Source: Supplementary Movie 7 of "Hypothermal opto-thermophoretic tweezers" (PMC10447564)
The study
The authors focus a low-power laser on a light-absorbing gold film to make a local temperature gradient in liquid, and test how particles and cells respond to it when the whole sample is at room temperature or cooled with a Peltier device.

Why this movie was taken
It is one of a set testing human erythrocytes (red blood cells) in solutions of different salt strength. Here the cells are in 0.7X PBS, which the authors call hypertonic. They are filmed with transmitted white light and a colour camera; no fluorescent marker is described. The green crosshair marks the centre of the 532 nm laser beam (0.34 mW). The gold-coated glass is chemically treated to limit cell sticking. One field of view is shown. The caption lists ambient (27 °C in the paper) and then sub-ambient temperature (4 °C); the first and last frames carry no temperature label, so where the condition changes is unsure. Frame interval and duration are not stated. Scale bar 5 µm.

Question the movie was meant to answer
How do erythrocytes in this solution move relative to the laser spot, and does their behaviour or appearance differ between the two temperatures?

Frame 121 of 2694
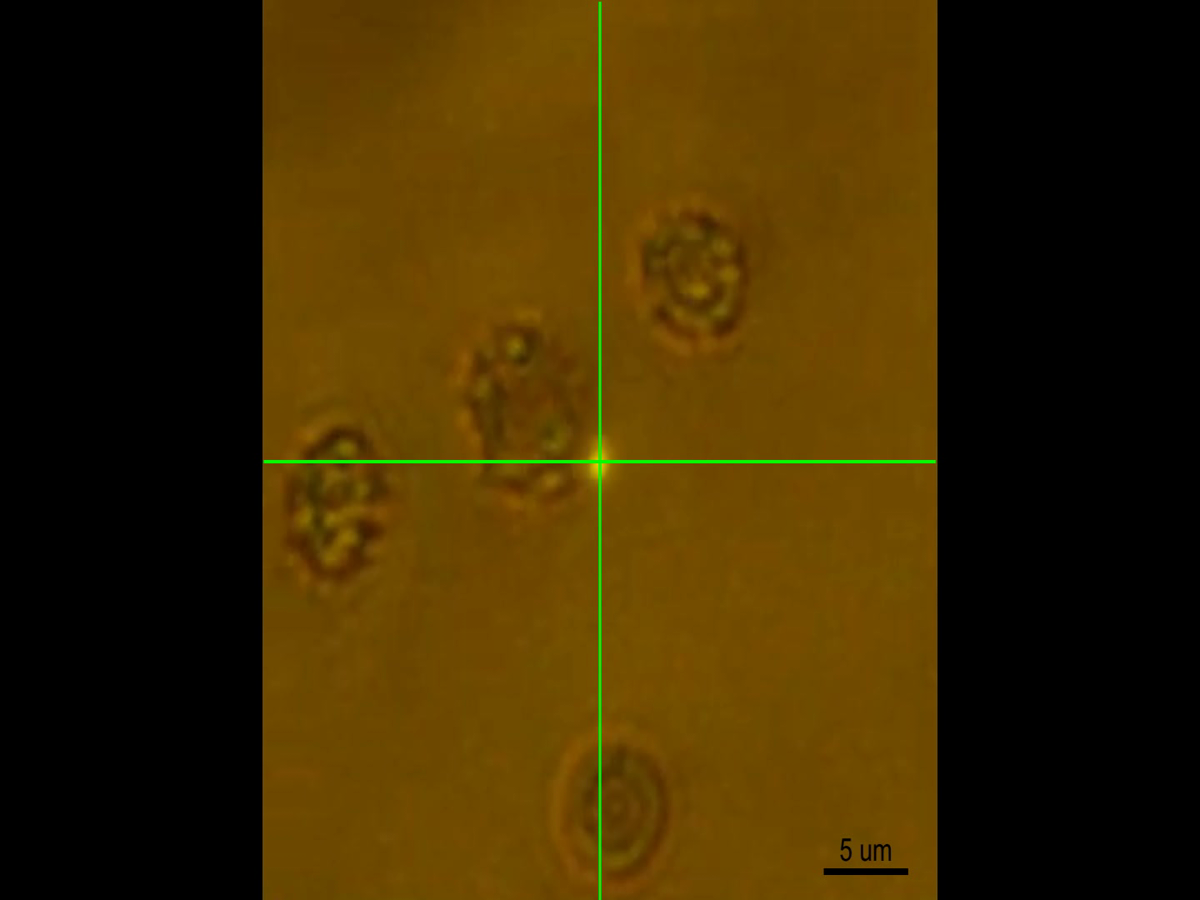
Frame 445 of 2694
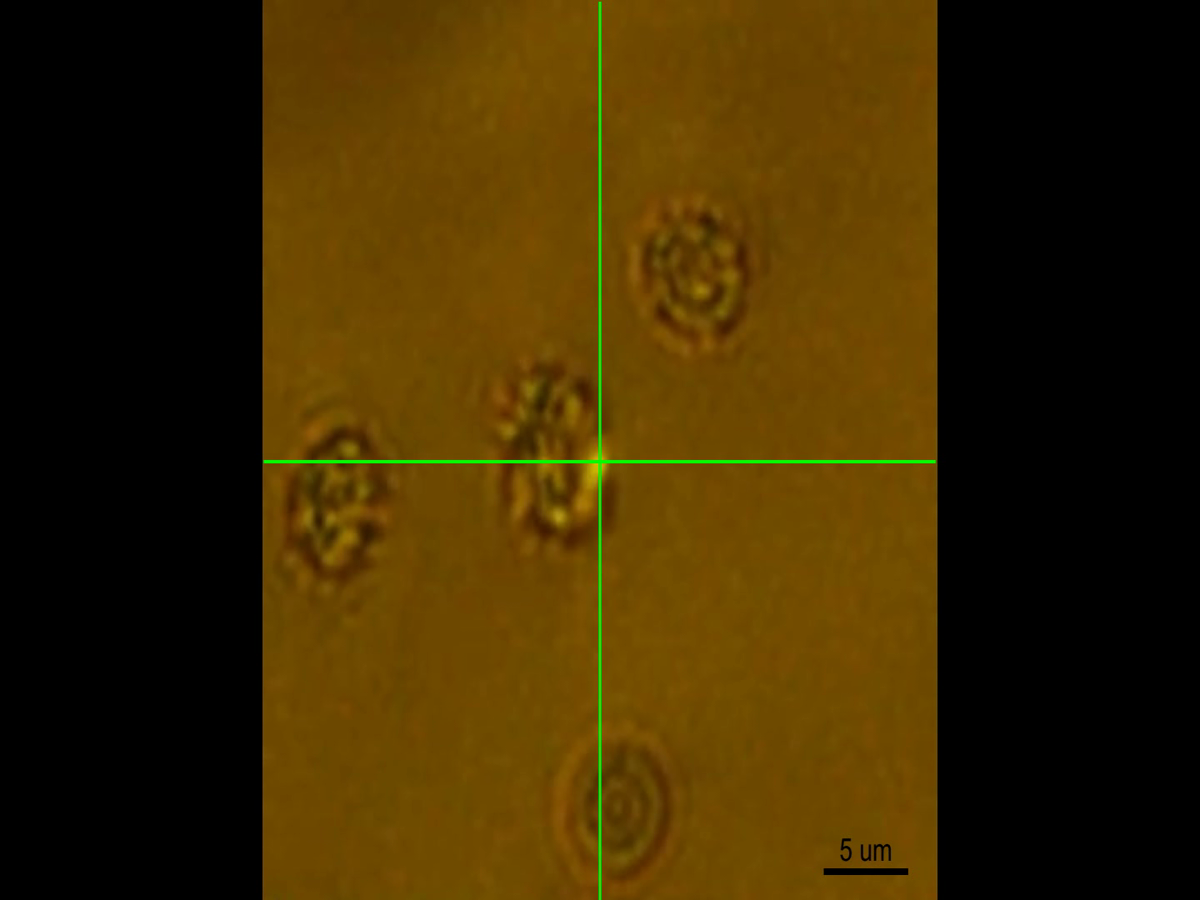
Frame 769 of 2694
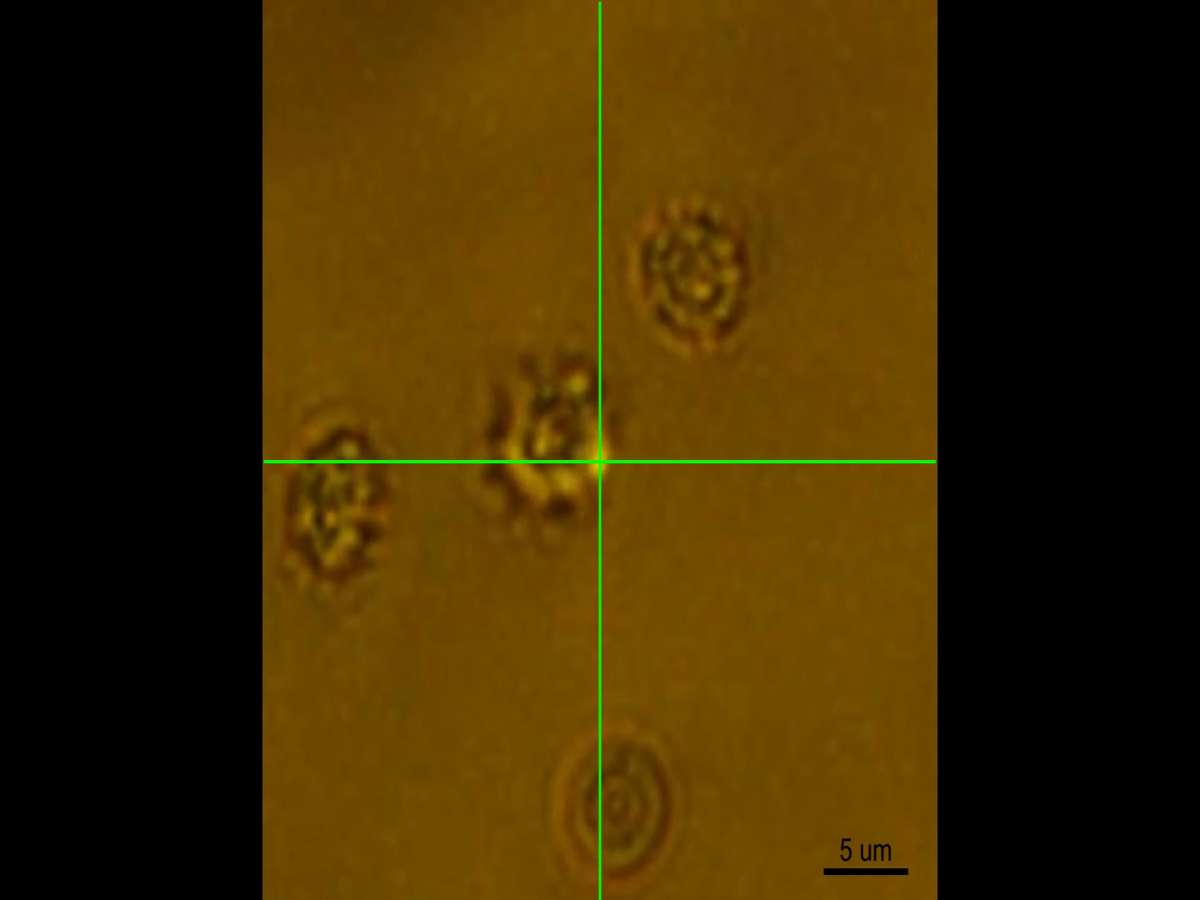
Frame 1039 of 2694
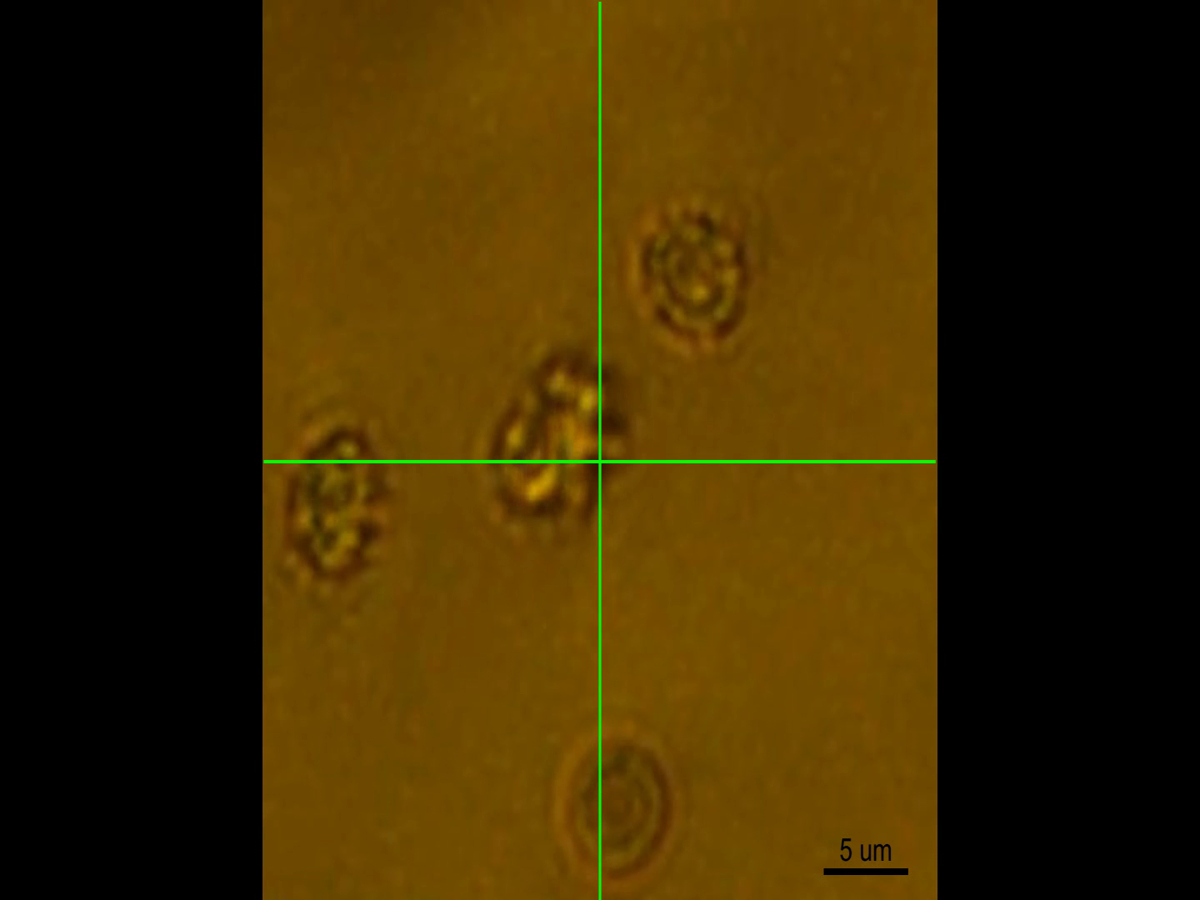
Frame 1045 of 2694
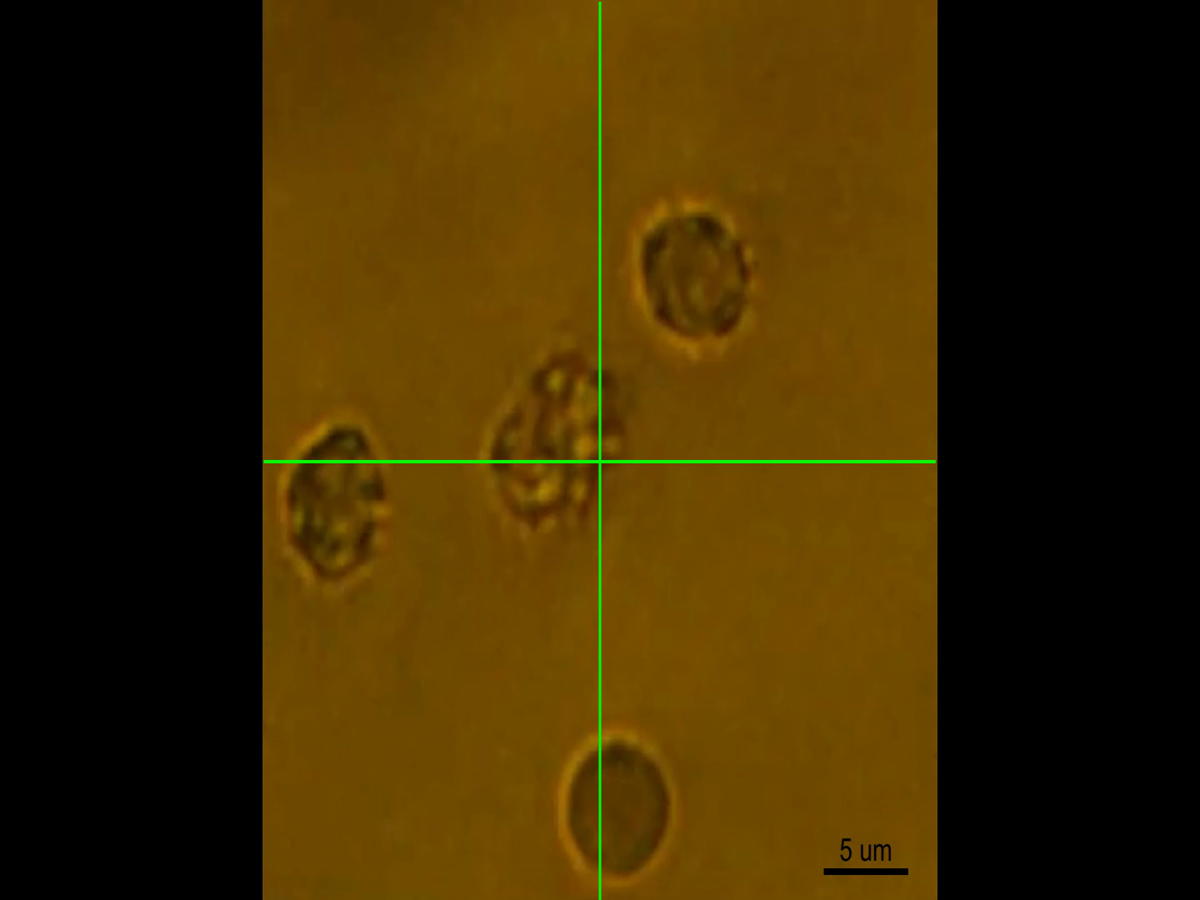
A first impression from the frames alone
Contrast of one cell suggests two episodes of height change with the laser on and a partial return with it off. The frames show this cell pale and low in contrast at 121. It becomes dark-rimmed with bright lobes by 561–1001. It is again close to its neighbours' sharpness at 1147–1294, then much coarser and thicker-rimmed at 1417–1873. The neighbours hardly change within either laser-on period. The focal sweep while the beam was dark (1045–1147) acts as a crude calibration: the cell lags its neighbours on the same side of focus as the later blur, being still textured at 1074 when they are dark with broad haloes. Inference: 'repulsion' at 27 °C is mostly axial, began by about frame 561 rather than only after 1417, and partly relaxed in the dark. Tilt also changes contrast and cannot be removed from one view.

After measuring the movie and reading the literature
Heated red cell turns, then probably lifts
One spiky red blood cell beside a laser-heated spot at 27 °C first seems to turn over and slide nearer the spot, and only later goes out of focus as if pushed off the glass; the height itself was not measured, and the paper's own bead drawing already shows such upward repulsion.

Height was not measured and cannot be from this film. What can be tested is whether one crenated red cell changes appearance when three neighbours do not, and whether that looks like blur.

It does change: 1 of 1 cell beside the beam, 0 of 3 neighbours. But the reader's timing is wrong. Up to frame 560 the cell gets sharper, its fine/coarse texture ratio rising from 0.46 to about 0.76 while it narrows to a bar. That fits a cell turning on edge. By 801–1010 the ratio is down to 0.43, yet the part away from the beam is still finer than at the start (0.64 against 0.54), so lift in the first beam-on period is doubtful.

The second period is firmer. From about frame 1360, with neighbours in constant focus, the ratio falls from 0.57 to 0.22 and the outline grows. This survives wider masks over the laser spot. The measure responds to known defocus: neighbours drop to 0.38 in the focal sweep. The one cell trapped at 4 °C shows no comparable fall. In Movie 3, bright-centre silica beads occur only within 7.6 µm of the spot (18 detections), while 23 of 23 farther detections stay dark-centred; near the spot both kinds overlap. Movie 2 has no focus reference and the reverse contrast order. Neither of two other red-cell movies shows the effect clearly.

The dark recovery was judged at a shifted focus. Matching focus by neighbours, the cell still changes by about 6 points, against 0.2–1.3 for neighbours; a fixed mask gives only 1.8. Yet cell images at 1116–1136 match the earlier sweep at only 0.45–0.78, so it also turned or changed shape. It even sharpened with the beam on. A clean rise and fall is not shown.

While "repelled" the cell moves inward, about 3.4 to 2.0 µm. The supplement's silica calculation gives inward and axial optical forces of similar size; applying it to red cells is untested.

The source already draws upward repulsion (Fig. 1a,c) and prints this cell's blurred end state without comment (Fig. 3g). SI Fig. 5 shows only static cells. Red cells lifted over heated gold are known at far higher power. What is left is one cell's sequence of turning, sliding and probable lift.

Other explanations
Turning alone: about 20 % for the whole record. For: bar-like view at 601, low sweep match in the dark, mixed result at 801–1010. Against: sustained loss of fine texture for about 500 frames.

Shape change or swelling from heat: about 10 %; not testable from one view. For: area growth. Against: rigid silica takes the same contrast sign.

Stage focus drift as main cause: under 3 %, 0 of 3 neighbours follow; but it does spoil the 1147–1294 comparison.

Laser light through the cell: adds to the bright lobe (spot signal about 40 to 97), but the texture loss remains with the spot mask nearly tripled. Under 5 % as main cause.

Convection: about 5 %. Known red-cell lifting used 47 mW, over 100 times this power.

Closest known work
Nearest: PMC10447564, the source (opened). Same: upward component of repulsion and bead defocus. Left over: order of turning, inward slide and defocus in one crenated red cell, and a change in the dark.

PMC6953016 (opened). Same: red cells lifted over laser-heated metal film and out of focus. Differs: 47 mW, convection, many cells.

PMC10189788 (opened in passages). Same: out-of-plane turning of cells in light-driven heat fields; cells in salty media seek cold. Differs: designed rotation traps, not erythrocytes on this film.

PMC9882605 (preprint of the source, seen) was not opened.

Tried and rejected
Contrast SD as height: rejected; it peaks near 600 when texture is finest. Raw 1147–1294 comparison: rejected; focus shifted. Pure-defocus match across the sweep: failed for the cell, worked for neighbours. First-period blur: weakened by the upper-part test. Movie 2 as a controlled repeat: rejected; no reference bead, and its centre goes bright to dark, the reverse of the red cell. Movie 3 distances: bright and dark detections overlap near the spot (medians 4.3 and 4.8 µm); the detector missed bright beads visible before 231, and some near dark hits may be dark rims. Micrometre calibration: impossible, sweep step unknown. First script ran out of memory. Only every 5th frame was decoded.

